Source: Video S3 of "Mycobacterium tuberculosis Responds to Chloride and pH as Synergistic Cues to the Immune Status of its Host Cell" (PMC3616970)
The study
The authors ask which conditions inside the phagosome, the compartment a macrophage forms around a particle it takes up, could serve as signals for Mycobacterium tuberculosis. Part of the work uses sensor-coated model beads, without bacteria, to measure chloride and pH in macrophages.

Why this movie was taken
It follows individual beads carrying both sensors. Live mouse bone marrow-derived macrophages (C57BL/6J wild type) were given IgG-coated beads in assay buffer at 37°C, about 2–5 beads per macrophage, and imaging began within 2–3 min of adding them. Green is BAC, a dye quenched by chloride and insensitive to pH; red is pHrodo, which gets brighter as pH falls. Both are on the same beads. The grey background, apparently transmitted light, shows the cells. Single panel, confocal; 10 z-slices over 12 µm are merged at each time point, every 2 min for 60 min (31 frames). No clock or scale bar is visible in the frames supplied.

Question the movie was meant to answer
Do the chloride and pH signals of individual beads change over the hour with macrophages, and if so, how do the two relate in time?

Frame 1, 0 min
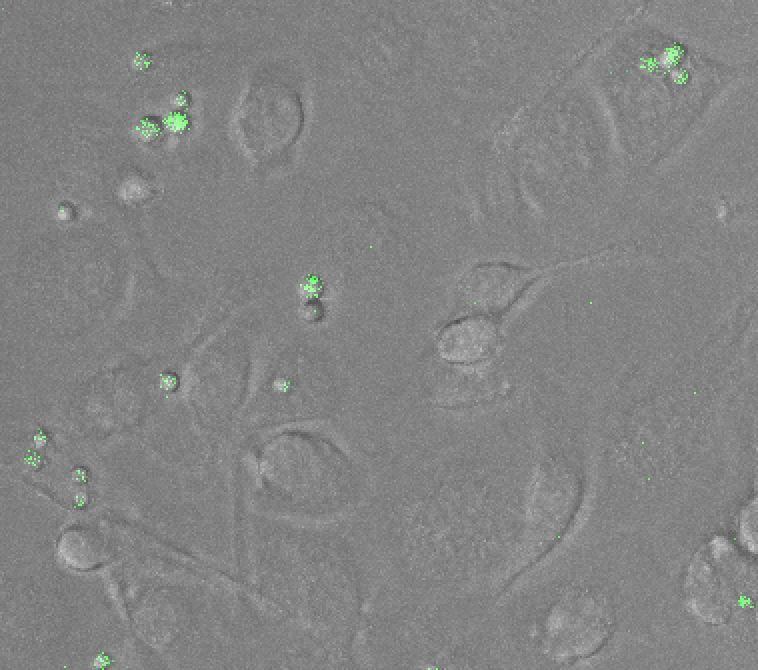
Mouse macrophages are meeting IgG-coated beads, and the beads still report a near-neutral, unacidified environment. BAC is detectable on most of them, while pHrodo is essentially absent. Many macrophages are flattened with long processes, and others are rounded. One group of beads lies over a spread cell, while others sit beside cells or over margins too thin to resolve. This merged view cannot separate bound beads from engulfed ones, though so early many are probably still outside or in very young phagosomes.

In macrophages generally, Fcγ receptors bind the IgG and drive actin-based engulfment. The new phagosome then fuses with endosomes and lysosomes, and its V-ATPase pumps in protons. Pumping builds up positive charge, which counter-ion movement must relieve. Chloride entering through channels or CLC exchangers is one candidate, so acidification and chloride accumulation could be coupled. Here, falling BAC on a bead would report rising chloride, and rising pHrodo would report falling pH.

BAC already differs between beads: in one touching pair, one bead is bright and its neighbour nearly blank. Unequal dye loading or local chloride could explain this, so each bead is best compared with its own start. Low BAC alone does not show uptake. In the study's cell-free control, similar beads in assay buffer keep clear BAC and gain no pHrodo, so buffer by itself should not cause a rapid change.

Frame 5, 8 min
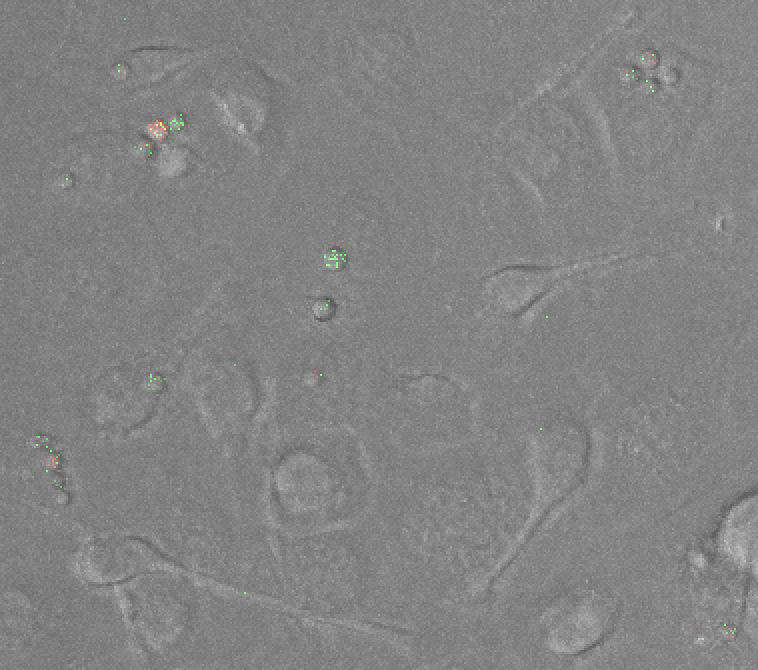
Several macrophages have probably sealed beads into phagosomes that are starting to mature: pHrodo now appears on a few beads, reporting the first clear acidification, after BAC has fallen on many. In the upper-left cluster, the brightest BAC bead keeps most of its signal to 4 min, loses about 70% by 6 min with pHrodo still at baseline, and shows pHrodo only at 8 min. The four beads over the spread cell give the clearest order: their BAC is almost gone by 6 to 8 min, while pHrodo is at most faint on one or two.

Chloride may therefore begin rising before detectable proton accumulation, although 2-min sampling and pHrodo's threshold could lengthen the apparent lag. Bleaching is unlikely to be the main cause, because the same beads in buffer without cells lose almost no BAC over 8 min in the study's control.

The central bead, which has drifted apart from its partner, keeps about half its BAC and gains no pHrodo. It lies away from any obvious cell, but a thinly spread macrophage could already hold it. Neighbouring beads differ, suggesting that each phagosome matures on its own schedule. Four beads at the left edge have drawn into a row, probably pulled together by a macrophage.

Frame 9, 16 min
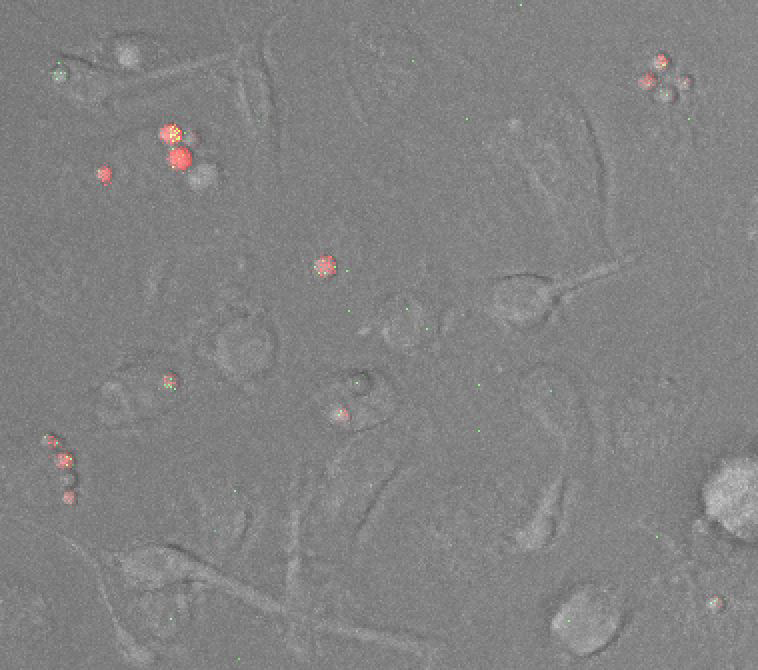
Acidification has spread to most beads, so many macrophages now hold sealed phagosomes with active proton pumping, probably by V-ATPase supplied or activated as endosomes and lysosomes fuse. Starts are staggered: in the upper-left cluster a second bead lights by 10 min, while the nearby solitary bead follows at 12 min. The rise is gradual as well. The first bead takes about 6 to 8 min from its onset to level off, and the second is still brightening at 16 min.

On the central bead, BAC is nearly gone by 10 min, pHrodo is first faint at 12, and it is moderate and still rising at 16. A thinly spread macrophage has therefore probably engulfed it. In the second cluster bead, BAC is likewise almost lost at 8 min, one sample before pHrodo appears.

That order fits chloride rising about 2 to 4 min before visible acidification, although pHrodo has a threshold. The strongly acidified first bead still keeps some BAC, so quenching is incomplete. The dark former partner of the central bead now lies over a rounded macrophage without pHrodo: low BAC and cell contact do not guarantee acidification.

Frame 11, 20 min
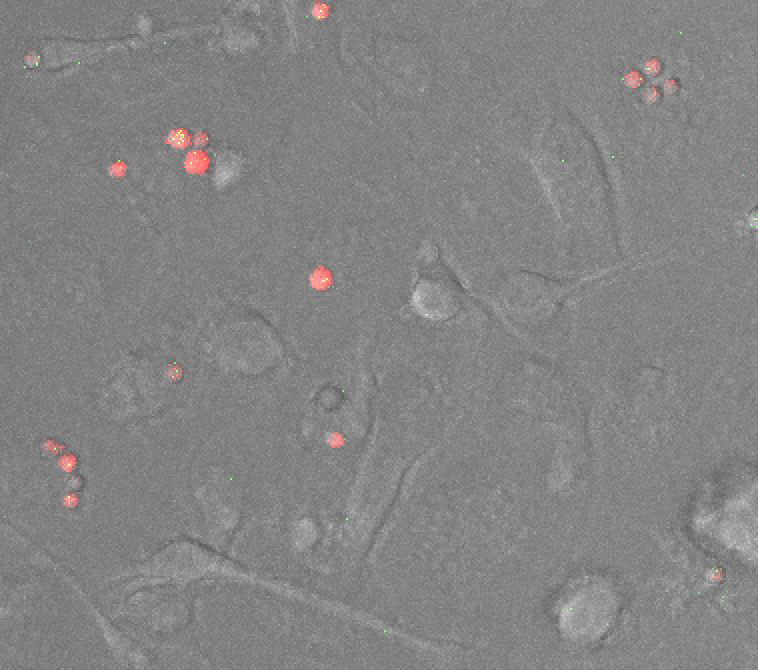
Proton pumping is now outrunning any further visible chloride change: phagosomes whose beads had already lost most BAC keep acidifying. The central bead's pHrodo roughly doubles from 16 to 20 min and becomes strong and nearly uniform, with only a few BAC pixels left. In the four-bead group, the last nearly blank bead turns faintly pHrodo-positive at 18 min and the others brighten, as does the small bead beside the first acidified one. Both the central bead and the four-bead group began with clear BAC and lost it minutes before pHrodo appeared, so low dye loading cannot explain the order. It fits chloride rising before acidification.

The macrophages remain unsynchronised. The bead in the spread cell has only modest pHrodo and some BAC, and the third bead in the left row and the dark former partner still show no clear acidification. One bead travels with the end of a migrating elongated macrophage, so it is attached or engulfed, yet pHrodo is barely detectable. A strongly acidified bead newly seen near the top has no visible history here.

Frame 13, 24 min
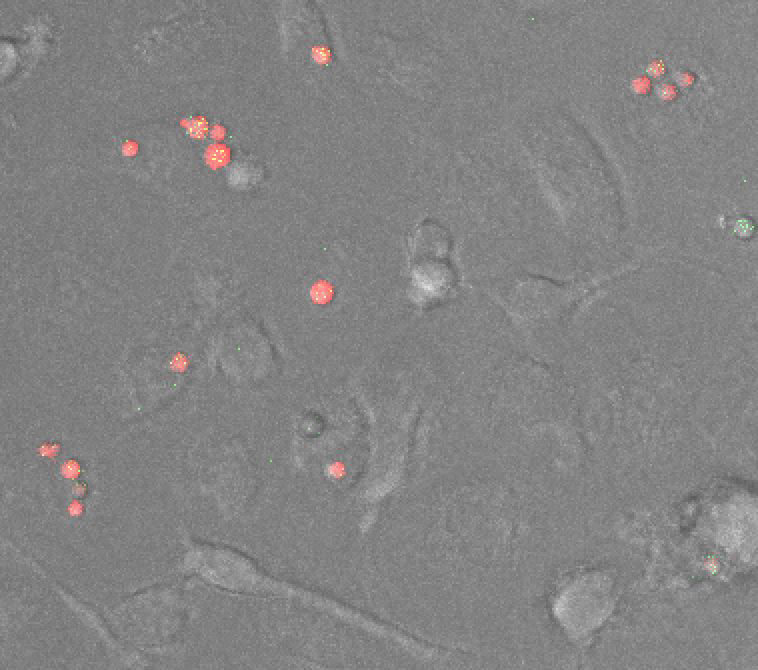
Macrophages are now acidifying the late-starting phagosomes, while the earliest ones change little. The bead in the spread cell at left gains pHrodo by 24 min. The third bead in the left row turns faintly positive, so its earlier dark state was a delay. pHrodo also strengthens in the small bead beside the first acidified one and in the four-bead group.

BAC shows no further consistent fall on the bright beads: its sparse pixels flicker, so chloride may be levelling off or BAC may be too dim to resolve more.

The upper-left cluster and the nearby solitary bead shift in broadly the same direction, as they would inside one thin macrophage. A faint grey body, perhaps a cell body, lies against the cluster on the side away from the solitary bead, so it does not by itself show that one cell holds them all. In the rounded cell below centre, the dark bead stays without pHrodo while travelling with an acidified one; it may be surface-bound or in a delayed phagosome.

A bead entering at the right edge keeps clear BAC without pHrodo, probably not yet in a maturing phagosome, which argues against bleaching alone.

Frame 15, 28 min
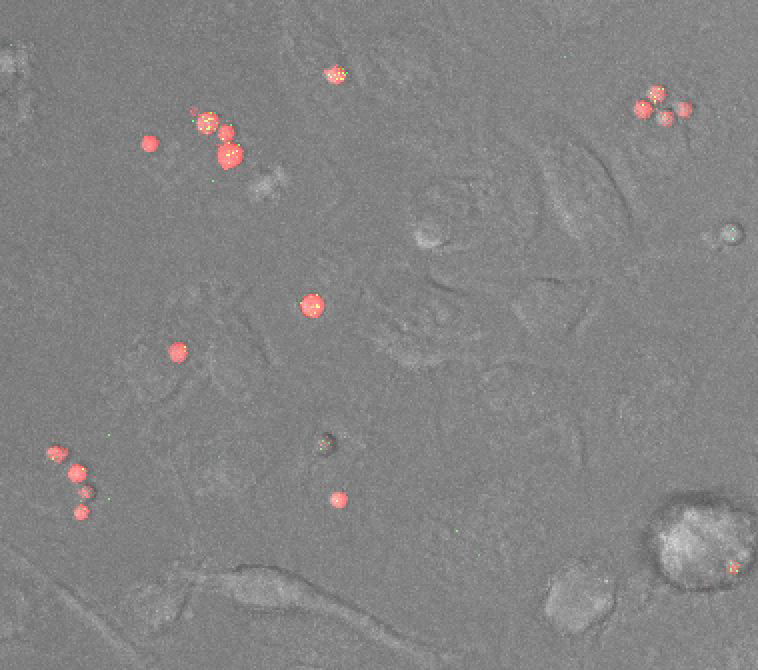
Macrophages are still bringing phagosomes further into maturation. The earliest ones, in the upper-left cluster and the central bead, sit at a visible pHrodo plateau, though their signal is close to the display ceiling, so further acidification could be hidden. The four-bead group and the left row, which started later and rise more slowly, brighten by nearly a fifth over these 4 min. The long-dark bead in the rounded cell below centre shows its first faint pHrodo at 28 min, having none at 26, so it was more likely delayed than permanently outside a maturing phagosome. In the spread cell at left, pHrodo becomes stronger and more uniform, while the bead's few BAC pixels thin no further than earlier flicker.

The right-edge bead's BAC drops sharply by 26 min and stays low without pHrodo. The fall is too abrupt for gradual bleaching and fits chloride rising before detectable acidification, though a focus change could also dim it.

The macrophages keep remodelling: the bright rounded cell near the centre flattens and spreads, while the large bead-carrying cell at lower right rounds up. Its bead gains some pHrodo by 28 min.

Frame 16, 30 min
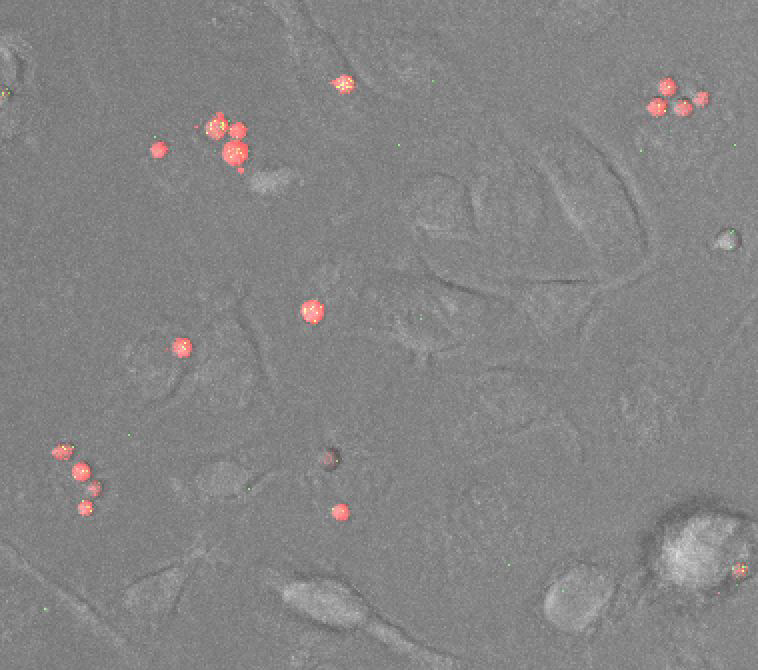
Macrophages keep acidifying their slower phagosomes, while the earliest ones hold near their visible pHrodo plateau. The long-dark bead below centre now has dim pHrodo across much of its surface, which supports a delayed start. Its BAC was already low, so proton accumulation is what the sensors can still resolve there. pHrodo also strengthens and evens out across the four-bead group, which shifts together as if one cell carries it. The right-edge bead still has almost no BAC and no pHrodo: low BAC alone does not establish phagosomal chloride.

In the spread cell at left, a few BAC pixels return while pHrodo stays strong, so their thinning at 28 min was probably flicker.

Small pHrodo-positive spots beside the upper-left beads change position. They may be small beads, or acidic vesicles or tubules carrying sensor shed from the phagosome. Below, the elongated macrophage draws in its rear process and its body thickens, so motility continues alongside maturation.

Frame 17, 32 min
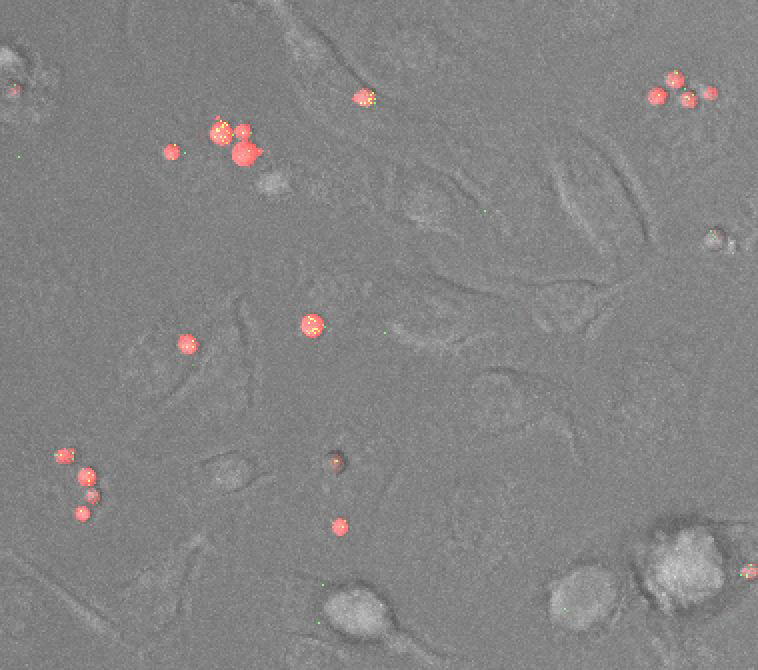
Macrophages hold the earliest beads in phagosomes at a steady visible acid level, with pHrodo strong and little changed in the upper-left cluster and the central bead, while slower ones are still maturing. The left row gains a little more pHrodo. In the long-dark bead below centre, pHrodo deepens again, a second rise after its 28-min onset, so acidification there is late. Its dimness is harder to read: this bead was nearly blank for BAC from the start, so it may simply carry little sensor. A bead coming into view in the granular cell at the left edge has only weak pHrodo, but its earlier course cannot be followed.

BAC pixels become fewer on one upper-left bead and more obvious on the central one, with no matching pHrodo change; that is probably flicker, not opposite chloride shifts.

The pHrodo-positive spot below that upper-left bead is gone, and a small bud now projects from the bead's side. This fits a mobile acidic vesicle or phagosomal tubule, though a tiny bead remains possible. The elongated macrophage below rounds up further, and the top bead moves with its cell's end, so the cells stay motile.

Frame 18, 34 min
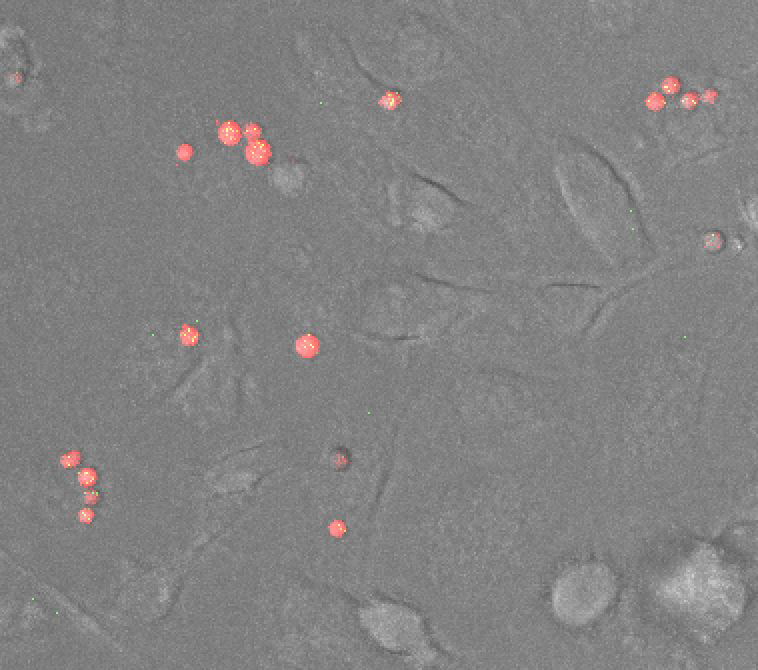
A macrophage is probably beginning to acidify the last clearly unacidified bead in view: the right-edge bead shows faint pHrodo over much of its surface, barely hinted at 32 min. Its BAC had fallen by 26 min, so this is another bead where BAC loss precedes visible acidification, here by roughly 6–8 min. That fits early chloride entry, but pHrodo's threshold or a focus shift could stretch the gap.

The earliest phagosomes hold their pHrodo plateau, while the four-bead group and the left row still brighten slightly. BAC pixels return on the lower upper-left bead and thin on the central one, reversing the last interval, which confirms flicker. The long-dark bead looks patchier, with no clear further rise.

The upper-left cluster, its solitary neighbour and the faint cell body move together, strengthening the one-macrophage reading. The bud on that cluster is gone while one appears on the spread-cell bead, suggesting dynamic phagosomal tubules or vesicles, though small particles remain possible. The top bead again travels with its cell's end.

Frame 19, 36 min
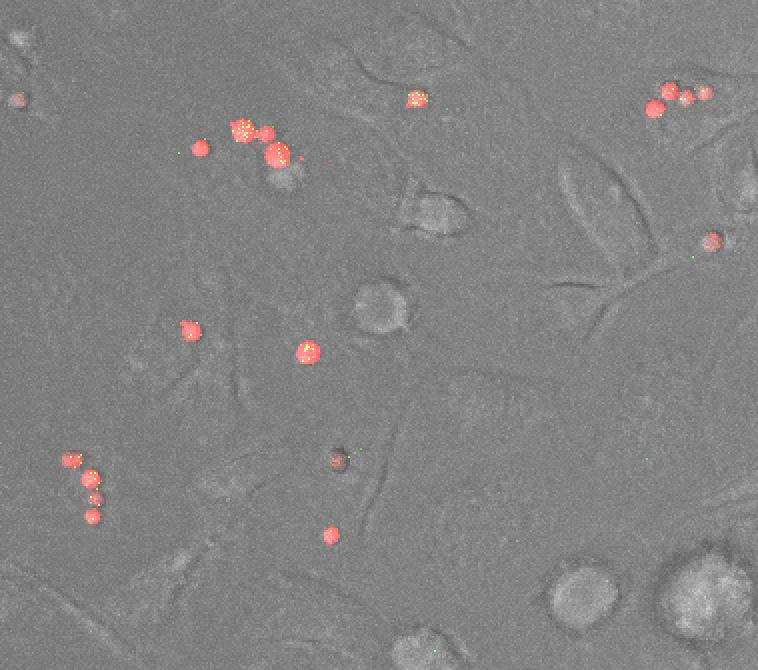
A macrophage is strengthening acidification around the right-edge bead: its pHrodo is brighter and covers more of the surface than at 34 min. That supports a true, late onset of proton pumping, after its BAC had already fallen. The long-dark bead's pHrodo is more even but still dim, through weak acidification or a low sensor load. Established phagosomes hold near their plateau, and their BAC pixels only flicker.

In the upper left, the beads shift toward the faint cell body while that body hardly moves, so my statement that they all travel together does not hold here. One macrophage may be drawing its phagosomes inward, perhaps by dynein on microtubules, though the body could belong to another cell.

A pHrodo-positive neck now bridges two of those beads, and the spread-cell bead keeps its bud. Phagosomal tubules or trapped vesicles could explain both, but small particles are not excluded. The thin, spread cell near the centre rounds up within 2 min, probably by cortical contraction and loss of adhesion.

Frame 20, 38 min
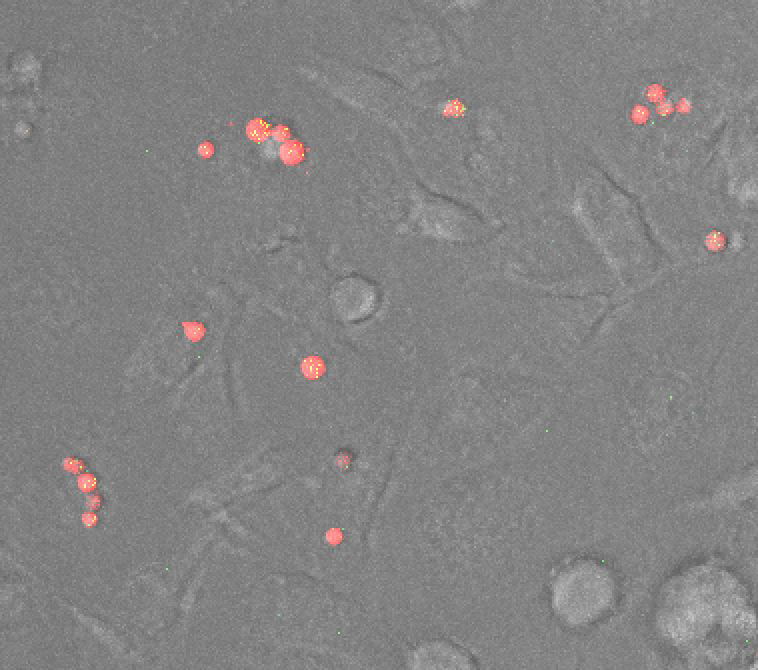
The macrophage at the right edge is now acidifying its phagosome strongly: that bead's pHrodo becomes bright and nearly uniform, about 4 min after its first clear signal at 34 min. Its late start was therefore followed by a rise like that of the earlier beads. A few BAC pixels return on it, which looks like flicker. The long-dark bead stays dim and patchy. Phagosomes clearly differ in timing, but a difference in the extent of acidification is uncertain, because this bead showed little BAC from the start and may carry little dye. Established beads hold near their plateau.

The weakly pHrodo-positive bead in the granular cell at the left edge has almost no signal now; leaving the imaged depth is likelier than re-alkalinisation.

In the upper left, the beads and the faint grey body shift in different directions. It now sits among the beads at roughly bead size, so it may be an organelle or unlabelled particle, not the cell body I called it. A pHrodo spot remains where the first bead's bud was, and the spread-cell bead's bud has become a taper. Both suggest membrane tubules stretching or pinching off, though small particles remain possible.

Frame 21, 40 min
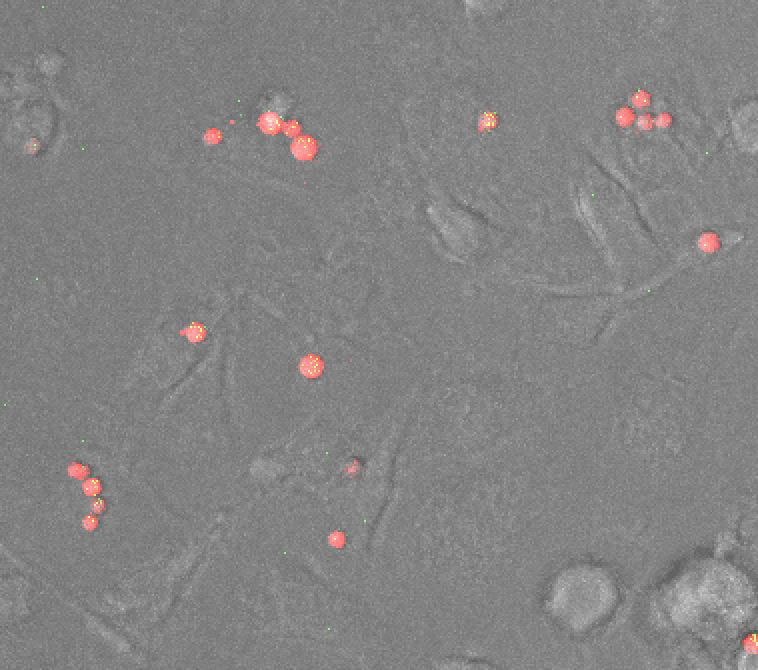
The macrophage at the right edge is still completing its late acidification: that bead's pHrodo rises by about a third again and is now strong and even, some 8 min after the first hint at 32 min. Its BAC pixels vanish again, so their return at 38 min was flicker. The other bright phagosomes hold their acid plateau while macrophages keep moving them. The long-dark bead is still dim and patchy. In the granular cell at the left edge, weak pHrodo reappears on the bead, favouring a depth change over re-alkalinisation at 38 min.

The four-bead group shifts together, and the top bead makes a larger move, consistent with active migration or phagosome transport. In the upper left, the grey body passes from between the beads to beyond them, so it is not fixed to this group. The spread-cell bead's taper becomes a small pHrodo-positive bud, compatible with a tubule pinching, though a small particle remains possible.

The rounded cell near the centre is no longer visible; it has respread too thinly to resolve or detached. A pHrodo-bright bead entering beside the large granular cell cannot be timed.

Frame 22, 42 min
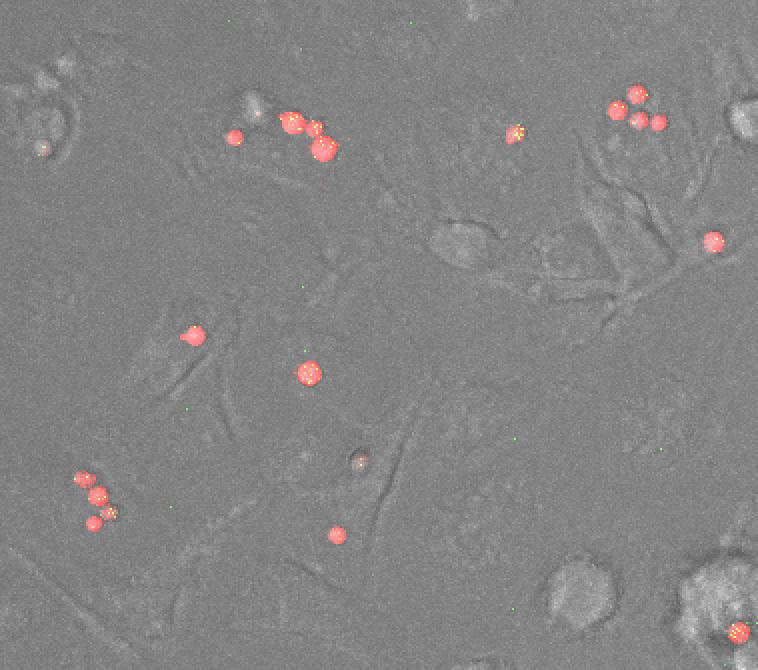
Most phagosomes hold their acid plateau, and the clearest activity is macrophages moving them. In the upper left, three touching beads and their solitary neighbour shift together by about one bead diameter while keeping their spacing, which again favours a single thin macrophage migrating or shifting them as a unit. The grey body moves the opposite way and now lies between cluster and neighbour, so it is probably not anchored to them. A tiny pHrodo spot now overlies it; if this is the spot seen near the cluster at 40 min, it travelled with the beads, as an acidic vesicle in the same cell might.

The bead entering at lower right has strong pHrodo and is probably engulfed. It lies at the margin of the large granular cell, where a second cell is coming into view, so which of them holds it is unclear. The long-dark bead's pHrodo looks weaker as its refractile rim appears, which suggests a depth change rather than loss of acid.

BAC pixels thin on the spread-cell bead and return on the third left-row bead, within the flicker seen before. Near the centre, a tapered macrophage draws in its pointed end and becomes oval.

